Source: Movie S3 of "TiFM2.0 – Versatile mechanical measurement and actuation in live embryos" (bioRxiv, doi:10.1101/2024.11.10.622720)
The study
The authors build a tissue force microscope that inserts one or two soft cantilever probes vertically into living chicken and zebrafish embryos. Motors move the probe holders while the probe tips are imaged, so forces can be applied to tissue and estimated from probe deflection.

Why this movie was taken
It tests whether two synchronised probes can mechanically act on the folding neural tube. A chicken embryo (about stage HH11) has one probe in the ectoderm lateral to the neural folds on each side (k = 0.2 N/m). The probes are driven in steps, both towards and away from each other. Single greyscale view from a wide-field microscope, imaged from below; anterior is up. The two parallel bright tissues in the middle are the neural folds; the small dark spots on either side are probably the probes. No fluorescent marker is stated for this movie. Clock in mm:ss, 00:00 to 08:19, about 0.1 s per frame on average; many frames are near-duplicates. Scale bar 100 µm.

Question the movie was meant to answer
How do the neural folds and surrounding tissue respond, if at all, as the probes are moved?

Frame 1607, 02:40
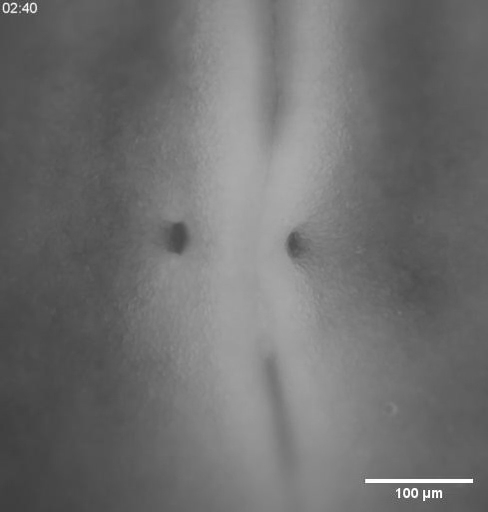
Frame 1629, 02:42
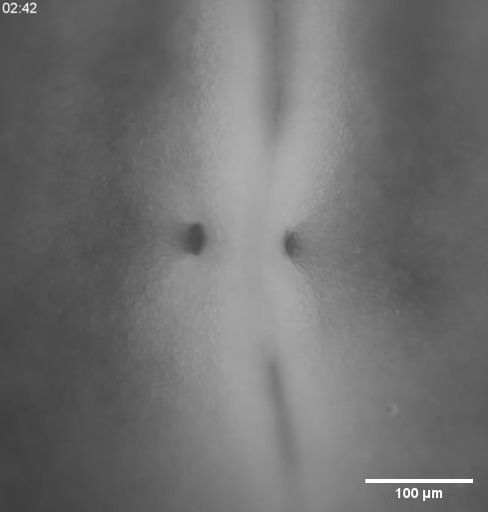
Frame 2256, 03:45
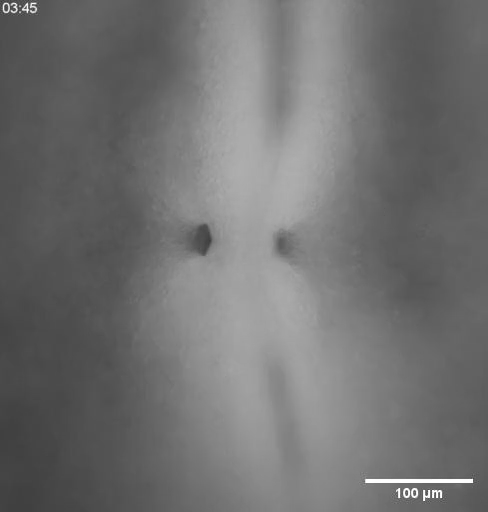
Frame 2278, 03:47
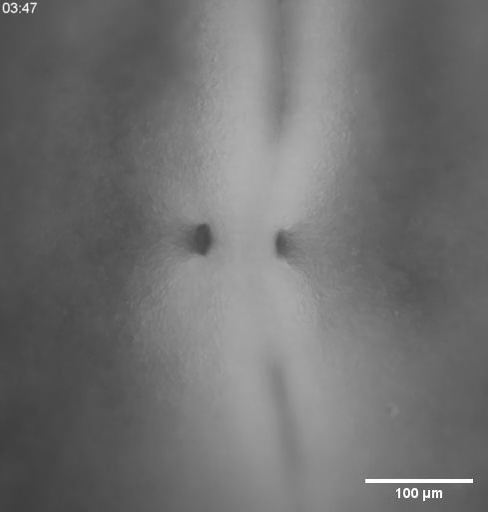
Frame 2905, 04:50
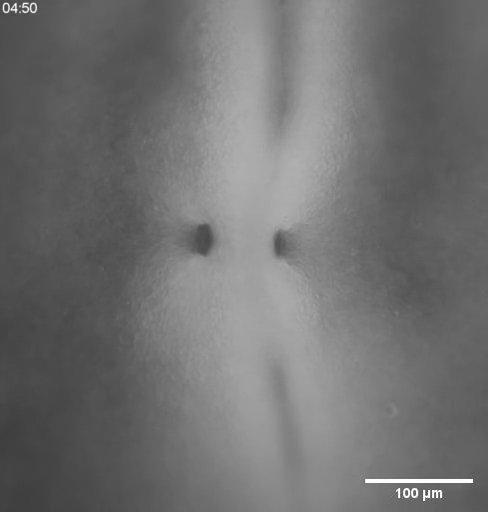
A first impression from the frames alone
Squeezing may have zipped the posterior gap by a short, lasting distance. Seen: the blunt front of the posterior gap moves posteriorly during compression, by roughly 15-20 µm as estimated from the contact sheets. It stays most of that way for about 30 s after the probes withdraw, whereas the anterior groove begins reopening at once. The pale textured stretch that later resists the pull overlaps this newly closed zone. It is drawn into a band across the gap at about 06:29 before it lets go of one fold. The notes saw no zippering because they followed gap width and the seam between the probes. Inference: forced contact for about 4 min may have started weak adhesion at an existing closure front. Known: in the chick spinal region, folds meet at separate contacts with gaps between (PMC13680966). Slow mechanical recovery or a focus change could give the same outline.

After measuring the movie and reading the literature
Squeezing shifted the gap front without proven zipping
In one chick embryo, squeezing the neural folds moved the front of an open gap about 17-19 µm tailward and it stayed there for 30 s after the probes backed off, but the pale tissue next to that front moved nearly as far, so the tissue was mostly carried along rather than newly sealed.

What cannot be tested comes first: this is one gap in one embryo, without adhesion label, section, unsqueezed control, or a long rest before pulling. Whether the folds stuck together is therefore open.

What is seen: the blunt front of the posterior gap moved tailward in steps with the probes, reaching about 20 px (19 µm), and sat at 18 px (17 µm) for the half minute after the probes backed off. About 60% of that came before the first frame the reader cited. Refocusing at 03:45 did not cause it. The reader's observation is right, except that the probes had not returned to their starting separation (168-171 versus 191 px).

Does it mean new closure? If the front had zipped, the pale bridge just ahead of it should have stayed still and gained length at its tail end. That bridge was there before any squeeze. Its nearest part moved 15-19 px with the front in 12 of 12 window and filter combinations, and was still displaced 15-18 px after release in 11 of 12, one being a wrong match. A painted artificial zip, built in similar steps, moved the front reading correctly and left the bridge reading at zero in 18 of 18 tests. This leaves at most about 3 µm of new sealing at the front after release, and none with the finer filters.

Evidence that cuts the other way: bridge texture further forward moved only 6-9 px (row 308), so the bridge stretched or slipped internally. Front and bridge also outran the ectoderm beside them, which moved 12-14 px on the left and about 2 px on the right. A loose plug sliding between the folds, with the walls meeting behind it, is therefore a live rival; I could not track the fold edges themselves. Removing the 7 px whole-field shift seen in 180 tracks leaves about 8 px of hysteresis.

I infer that squeezing pushes midline tissue tailward and that it recovers slowly. The next outward step took both front and bridge back to about +12 px; later tracking is too poor to count. That the band spanning the gap at 06:29 is the old bridge is judged by eye.

The paper shows the shifted front in Fig 4D without comment, plots probe-gap hysteresis in 2 of 2 embryos in Fig 4E, and reports residual displacement after compression in Fig 5. Fig S1 concerns other tests. Chick button contacts with gaps are published (PMC13680966). Movie S1 shows one similar pale-ended gap, but its widening after release is by eye and my width measure did not confirm it. Low interest: an ordinary passive shift is the best reading.

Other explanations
(a) Loose plug slips tailward between the folds and the walls meet behind it (about 12%): fits the bridge moving further than flanking ectoderm and the smaller motion of row 308; against it, that row could equally reflect stretch, or poor tracking along a seam-like streak. Fold-edge material was not tracked, so this is open. (b) Tip outline changed by gap narrowing (width 30 to 21 px) and blur: adds a few px; about 6% as main cause. (c) True new sealing at the front: 3 px or less after release (3 µm) by front-minus-bridge, and zero or negative with finer filters; about 5%. (d) Whole-field drift alone: gives about 7 of 18 px after release, not the rest; about 2%. (e) Refocus: rejected.

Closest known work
Nearest opened: PMC13680966 (passages): chick spinal folds meet at button contacts with gaps that close in 20-30 min; the most posterior contact zippers. Same: contact beside a blunt gap. Differs: no imposed squeeze, closure over tens of minutes. Also opened PMC11525178 (passages): about 100 nN apposition force in chick; no forced gap closure. The source paper itself (opened) is nearest for lasting displacement after compression. Not opened: PMC7008250 (mouse zippering), PMC7487363 (quail viscoelasticity). Left as new: only the measurement that one gap end and its adjacent bridge shift together under a squeeze.

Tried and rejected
Gap-contrast threshold failed when the anterior groove reopened. Longer bridge windows gave 24-25 px (more than the front) or only 6-7 px by direct match to the pre-squeeze template; they include repeated or seam-like texture and disagree, so they were not used. Short windows agree up to frame 3200; beyond it chained matches jump, while a direct match from the pre-squeeze epoch gives bridge +12.2 to +12.5 and front +12.0 to +12.1 px at frames 3245-3520 (broad filter, NCC 0.88-0.97). Right-ectoderm per-frame tracks drifted at low NCC, so epoch tracks were used. My first painted-zip control did not test these short windows; a check does.

